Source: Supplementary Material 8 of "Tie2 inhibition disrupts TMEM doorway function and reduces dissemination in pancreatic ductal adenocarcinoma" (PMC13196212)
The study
The authors image pancreatic tumours in living, anaesthetised mice through a stabilised window by multiphoton microscopy, and test what the receptor Tie2 does in tumour cell spread.

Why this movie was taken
It appears to belong to the intravital description of tumour cells, macrophages and vessels. The mouse is probably a Rag2 knockout with CFP macrophages (Csf1r-GAL4-VP16/UAS-ECFP), carrying an orthotopic tumour of YFP-labelled KPCY C-EMT 3077 cells; this is inferred. Going by the paper's colours, green is tumour cells, blue is macrophages and red is vasculature (155 kDa TRITC-dextran in blood). CFP is also detected in the green channel. The yellow and orange surfaces are not explained. One panel, a 3D surface rendering in a box. Scale bar 5 µm. The printed clock runs from 0:00:03 to 0:00:42; it may not be true elapsed time.

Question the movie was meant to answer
How are tumour cells, macrophages and blood vessel arranged in 3D, and does this change during the recording?

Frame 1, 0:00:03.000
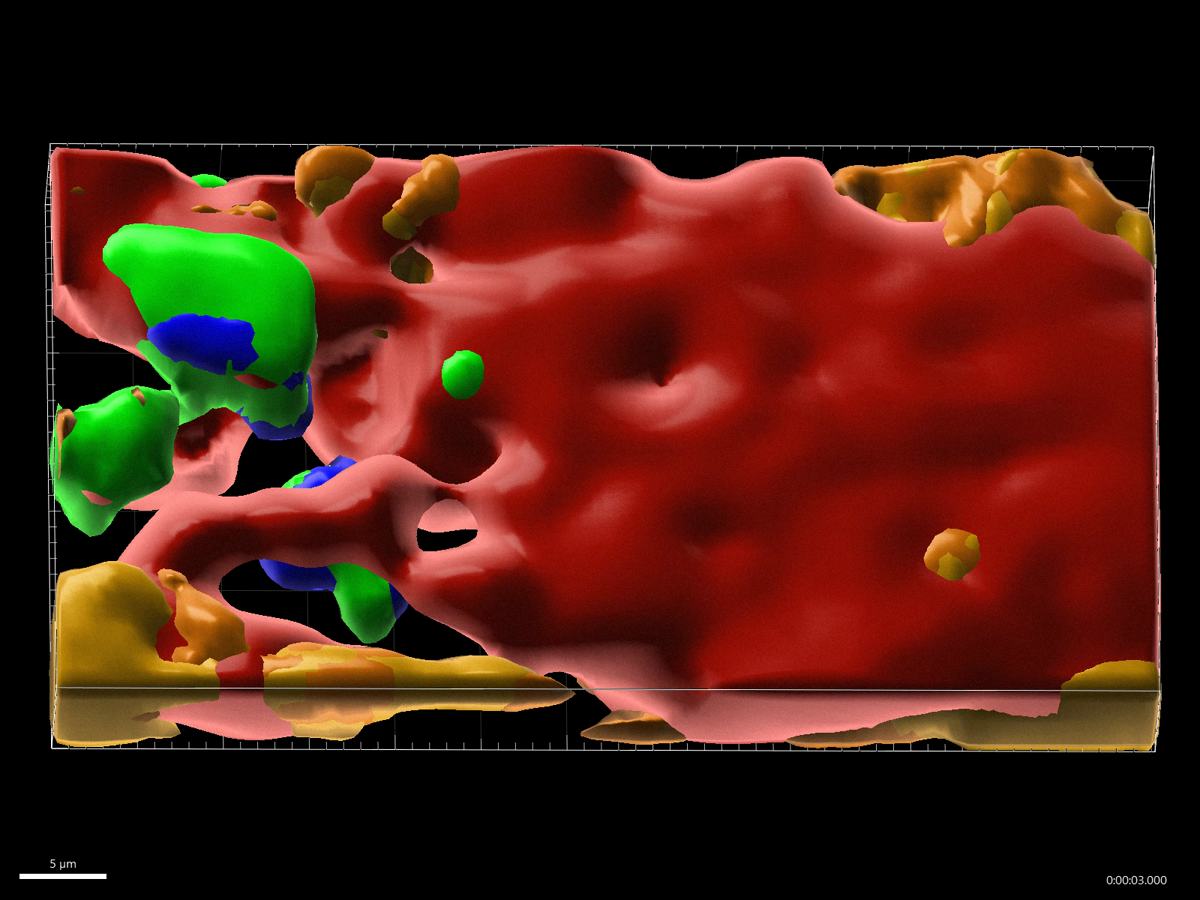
In this pancreatic tumour, carcinoma cells and macrophages lie against a blood space, the arrangement from which tumour cells can enter the circulation. In earlier work, mainly in breast cancer, intravasation occurs at TMEM doorways, where a tumour cell, a Tie2-expressing macrophage and an endothelial cell touch. Macrophage VEGF-A there briefly loosens endothelial junctions, letting plasma leak and tumour cells cross (PMC8616247). The study asks whether Tie2 supports this in pancreas; this view tests the 3D arrangement and its stability.

The dextran-filled space is broad on one side and breaks into narrow, looping strands on the other. In the study's matching single-plane recording, dextran is clear in the broad part, but under the strands it is no brighter than in nearby tissue. The strands are therefore more likely faint or leaked dextran near threshold than vessel branches. Tumour-cell and macrophage surfaces cluster among them. The largest tumour surface, roughly 12 µm across and so about one cell, has macrophage signal along one edge, and a second mixed group passes behind a strand. This closeness fits a doorway but does not prove one, because the endothelium is unlabelled and Tie2 is not shown. The small isolated tumour-channel body over the vessel carries equally strong macrophage signal in that plane, so it is probably a macrophage process or small macrophage fragment seen through CFP bleed-through. The remaining surfaces are not explained.

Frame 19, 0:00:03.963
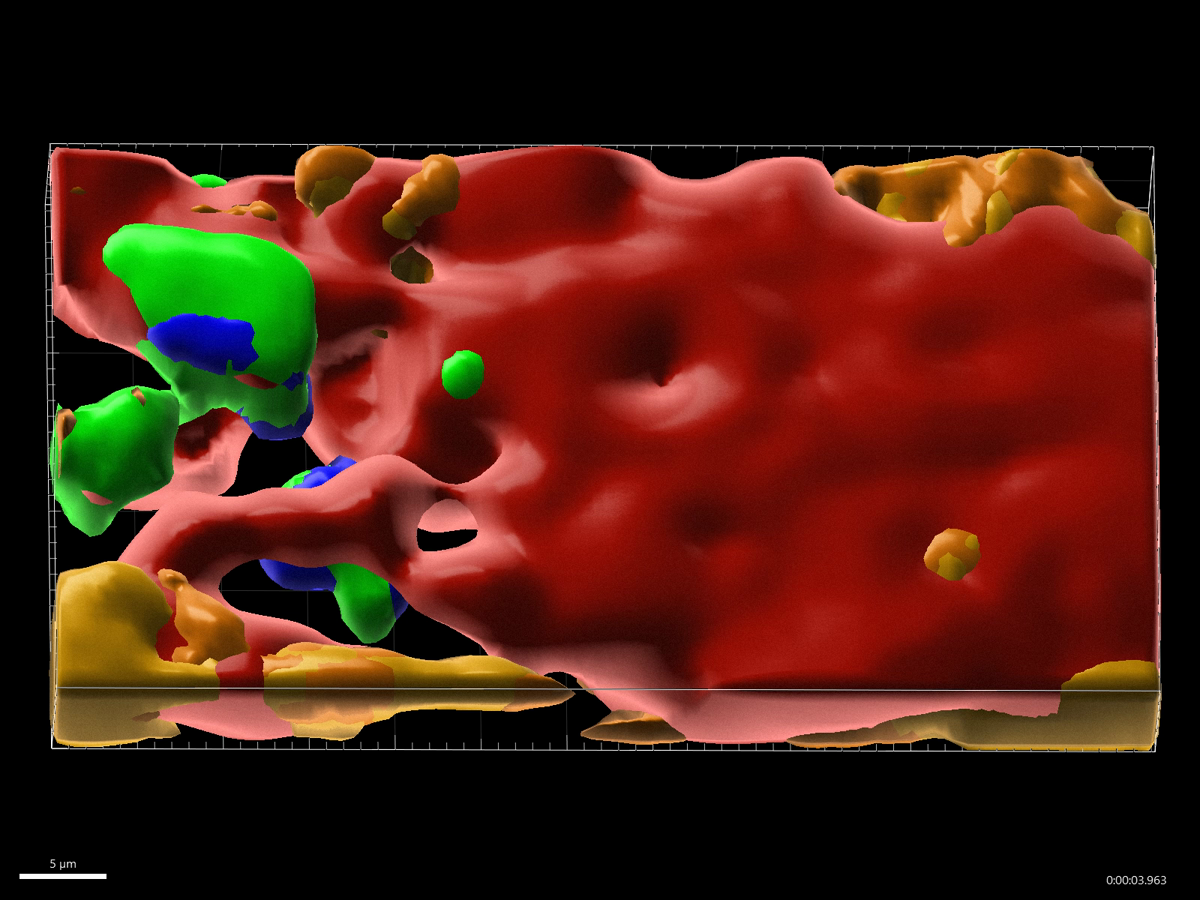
The tumour cells, macrophages and blood space keep the same arrangement over this interval: the contacts, the strands and the small tumour-channel body are all unchanged. If the clock is true, this stillness says little about cell behaviour. Motile carcinoma cells and macrophages in other tumours typically cover a few micrometres per minute at most, so one second would move them less than about 0.1 µm, and an intravasating cell would look just as still.

The blood space is more telling. Blood cells exclude dextran, and in a perfused vessel they would pass within a second, yet every dent and hole in the dextran surface stays fixed. Either flow here is stalled or, more likely, these frames replay one reconstructed stack, with no new sample of the tissue. The steady contacts are therefore not evidence of a stable doorway.

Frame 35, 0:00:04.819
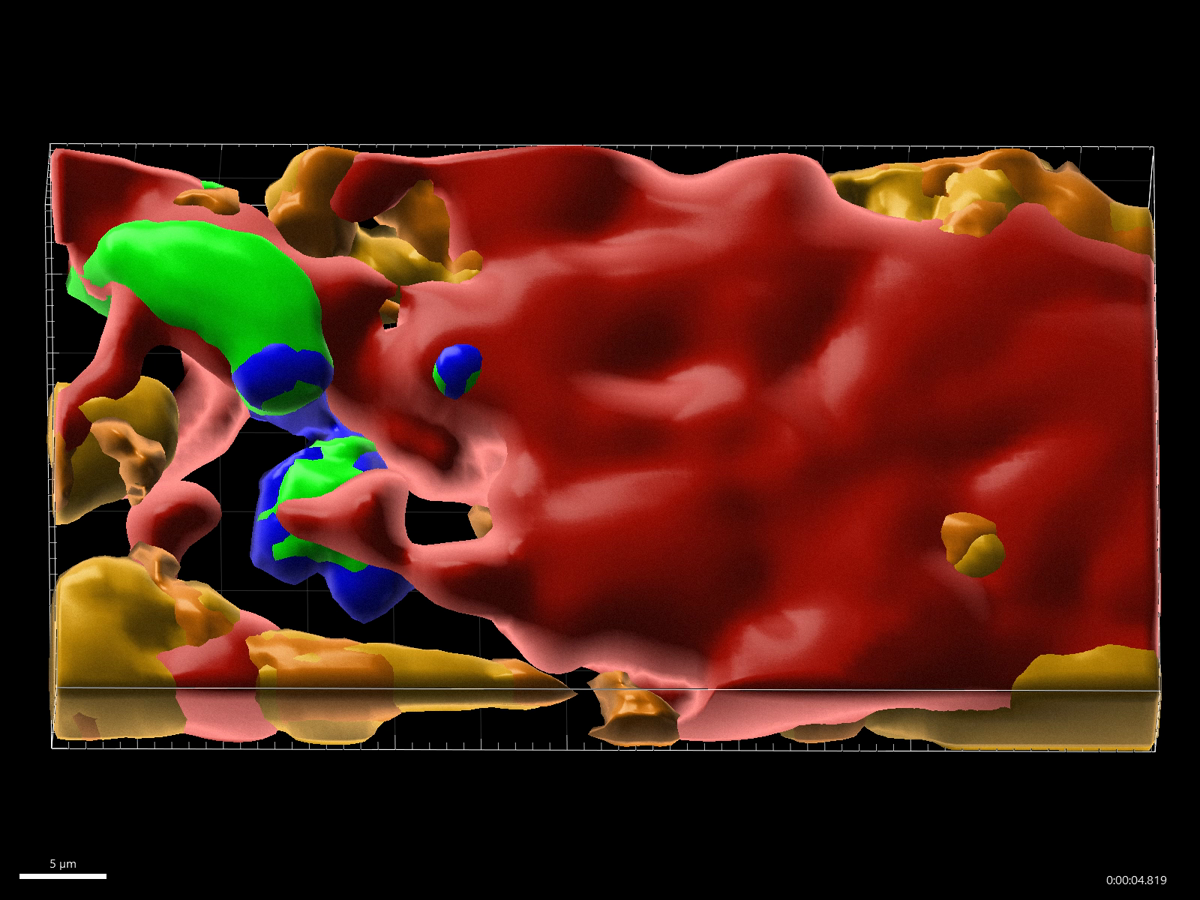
The tumour cell and macrophages beside the vessel have rearranged, while the broad blood space keeps its overall outline. The change comes in one step and then holds, so the movie probably displays successive reconstructed stacks, each for about a second. The real interval is unknown and no speed can be given.

The largest tumour surface has become a curved, elongated body. Macrophage surface now caps its end and continues as a thin bridge to the second mixed group, where macrophage signal has expanded. In the matching single-plane recording, the curved body carries almost no macrophage signal and the cap sits at its end. This is therefore probably a tumour cell bent toward a macrophage, not macrophage signal misread as tumour.

The dextran strand over the second group has broken into blunt ends. Because the strands were near threshold, a small drop in signal could do this as easily as a passing blood cell or true collapse. The second tumour surface has given way to an unidentified one in nearly the same place, so reclassification is more likely than movement. The small body on the vessel now carries mostly macrophage surface, as expected if it is a macrophage process or fragment whose CFP enters both channels.

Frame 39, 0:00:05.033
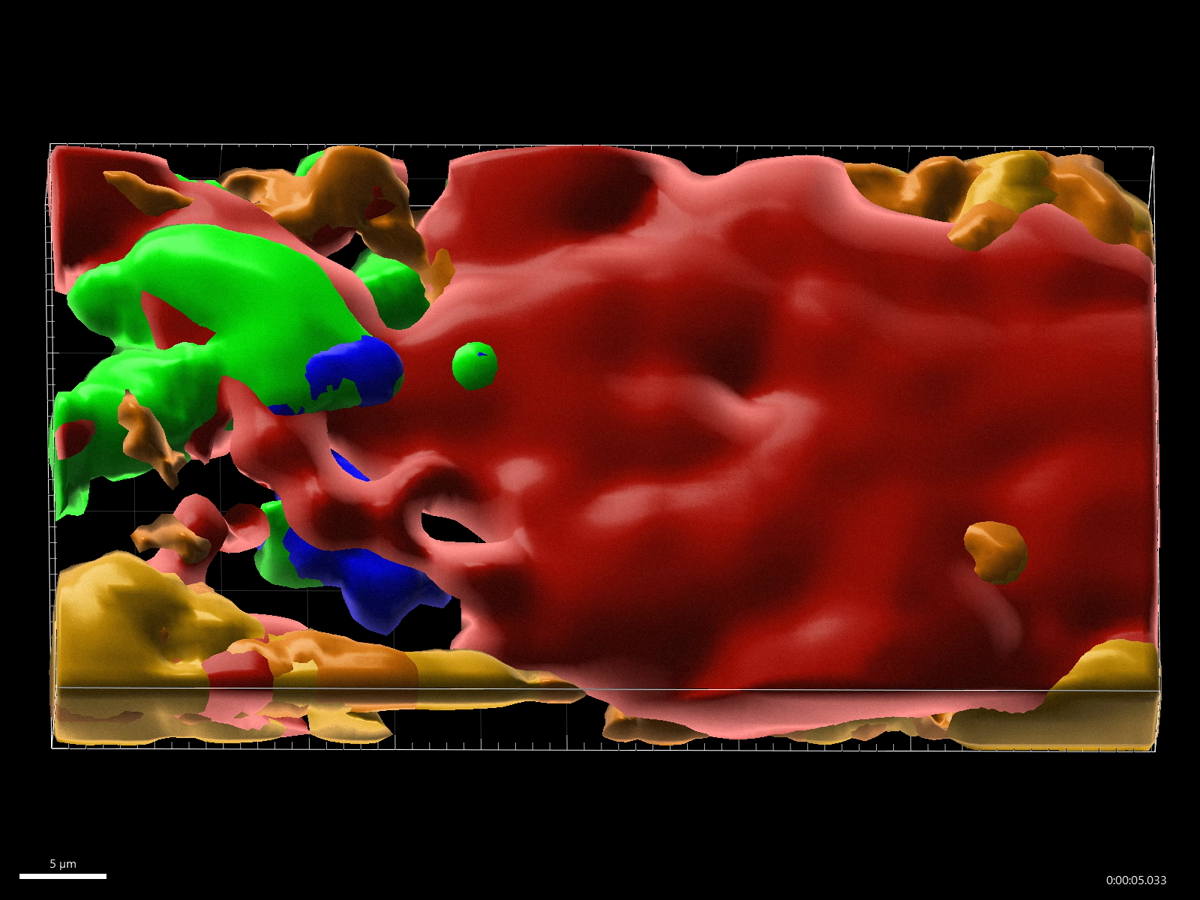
The tumour-cell and macrophage cluster has rearranged again beside the blood space. The large tumour body's macrophage-capped end lies about 4 µm nearer the broad vessel. Roughly 1 µm of this is probably tissue drift, since both small isolated bodies shift that far the same way; the rest could be protrusion or a redrawn surface. The cap persists across the step, so this pairing is the more durable contact so far.

A second tumour lobe now joins the main body where an unidentified surface stood. That surface may have been a separate tumour-channel object recoloured on merging, which would favour reclassification over the cell having left.

Dextran again spans the second mixed group, which argues against lasting collapse of that strand and fits signal near threshold. The strand hides most of the macrophage bridge, so its loss is unproven. The small body on the vessel has flipped back to almost entirely tumour channel, yet in the matching plane its macrophage signal remains as strong as its tumour-channel signal. CFP in both channels therefore explains the flip, and the tumour cell's end now lies about 4 µm short of this body.

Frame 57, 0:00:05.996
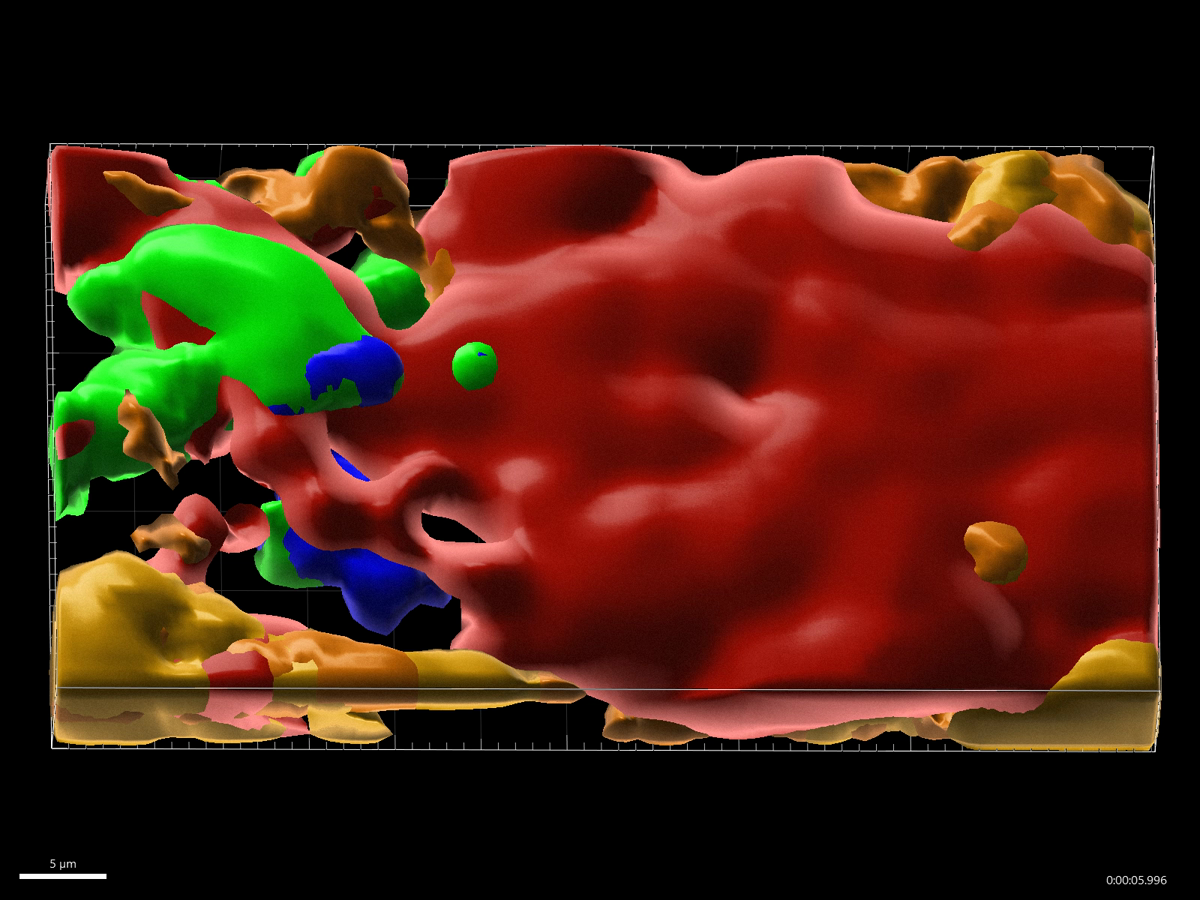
The tumour cells, macrophages and blood space did not visibly change over this interval. The macrophage-capped end of the tumour body stays beside the broad vessel, dextran still spans the second mixed group, and the small body over the vessel remains almost entirely tumour channel. Even the gap between the looping strands and the shallow relief of the dextran surface are fixed, which again suggests that one reconstructed stack is being held on display.

The tumour–macrophage pairing therefore gains no new support as a lasting contact, and the refilled strand cannot be called stably perfused, since both rest on the same single sample. The tissue's real changes, whether cell protrusion, vessel filling or shifts in how surfaces are assigned, can be judged only between stacks.

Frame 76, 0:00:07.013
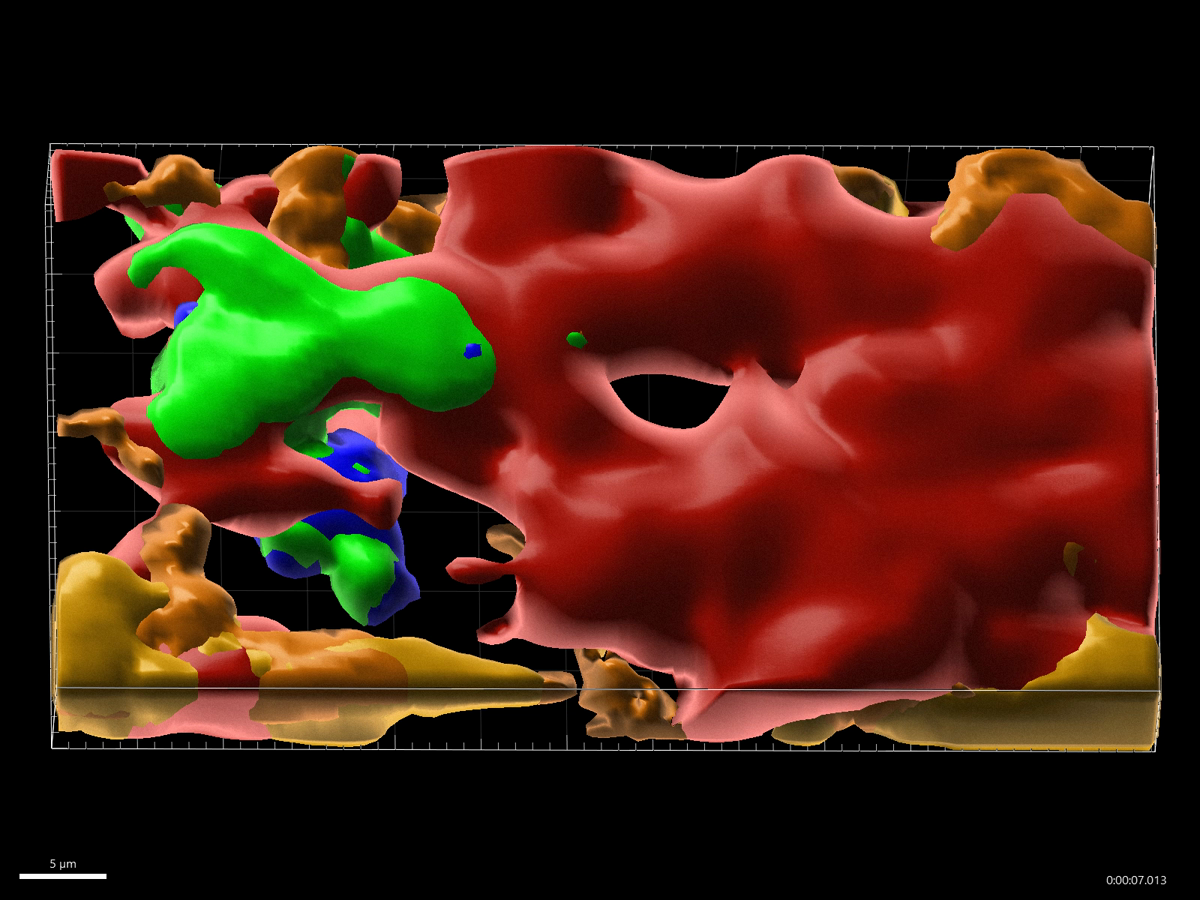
The tumour cell extends along the blood space until its tip reaches the small macrophage-signal body that lay ahead of it. This comes in two steps, each as the printed clock passes a whole second, so the clock probably counts stacks. The tip first advances about 5 µm and meets the body, which shifts under 1 µm; it remains as the macrophage speck at the tip. The tip then holds and swells, and tumour surface at the rear disappears. Front-first extension followed by rear loss fits a migrating carcinoma cell, though redrawn surfaces could mimic it, and entry into the lumen is not shown.

The former macrophage cap is no longer distinct; it may have merged with that speck. A separate macrophage-signal body, about 4.5 µm wide, appears 8 µm farther along the vessel in the first stack and shrinks to a dim speck in the second, so it is probably a passing or briefly visible object. The macrophage column reappears beneath the retreating strand, and tumour surface now reaches it.

Beyond the tip, a hole opens in the dextran and widens to about 7 µm. The matching single plane already held a dextran-free disc of about 8 µm here, ringed by dextran, so an unlabelled cell in the lumen is likely. Dextran around it falls by roughly a third to a half, while a neighbouring vessel changes little, so the ring is probably breaking through poorer local filling.

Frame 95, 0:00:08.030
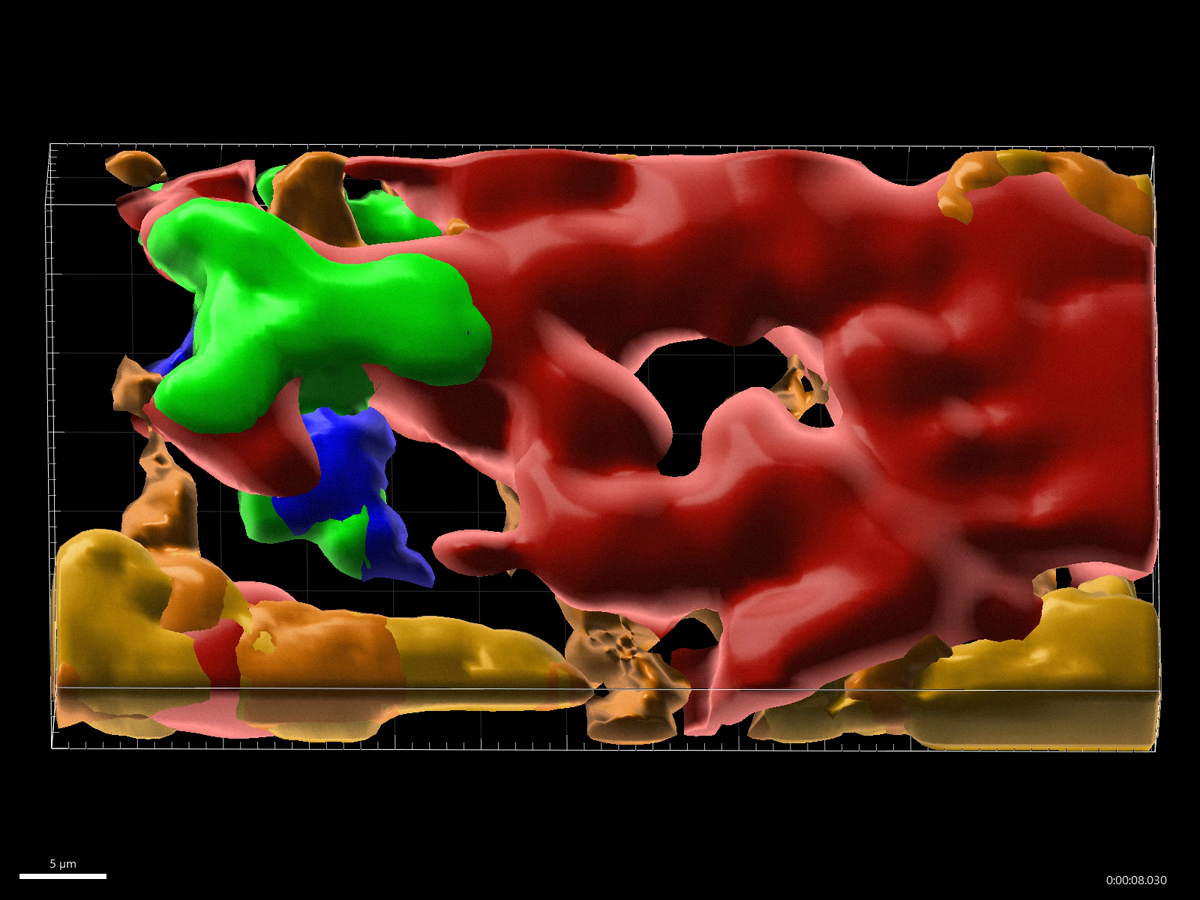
The tumour cell's advance has stalled against the broad vessel, while the dextran-filled space around it has reshaped in one step, again probably a new stack. The leading lobe's roughly 1 µm shift matches that of a nearby dextran stub and is probably tissue drift. The rear is now forked around a deep notch, which could be a cell still remodelling its trailing end or a redrawn surface. Migration therefore gains no further support, and entry into the lumen remains unshown.

Macrophage surface has almost vanished from the tip, but the matching single plane still shows strong macrophage signal there, so the contact persists and is merely covered by tumour surface. The macrophage column also persists and lies more exposed because the overlying strand has shortened by about 5 µm. Tumour surface from behind the main body now reaches its top, though CFP bleed-through could supply that link.

The dextran hole has widened from about 7 to 12 µm and passes through the whole rendered depth. Dextran in this part of the vessel falls by roughly a third in one stack, while a neighbouring vessel holds its signal, so a local loss of filling is the best reading. A cell clump or tissue pillar could still add to the gap, but one arrested blood cell is too small to fill it.

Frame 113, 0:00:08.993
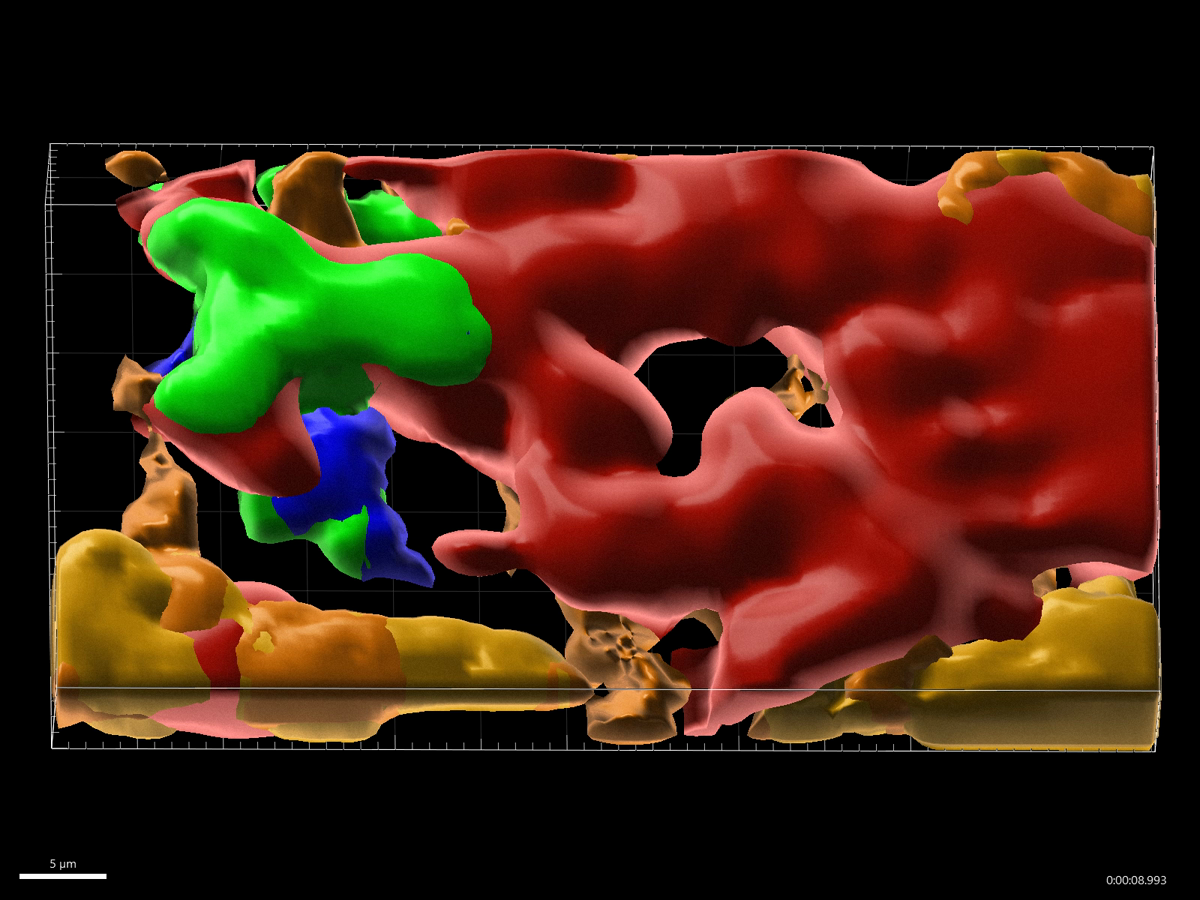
The tumour cell, macrophages and blood space did not visibly change over this interval. The forked tumour body still lies against the broad vessel, the macrophage column keeps its tumour-channel contact, and the dextran hole keeps its outline, so this is probably the same reconstructed stack held on display. The hold cannot show that the cell has stopped migrating or that the hole is a lasting feature.

The static view does refine two points. Macrophage surface is visible behind the fork at the tumour body's rear, a possible second neighbour besides the macrophage signal at the tip, although depth hides whether they touch. An unidentified surface also sits at one margin of the dextran hole, so the gap is not wholly empty. That could be a tissue pillar or a cell excluding dextran alongside the local drop in filling, but without knowing what that surface represents, this remains a guess.

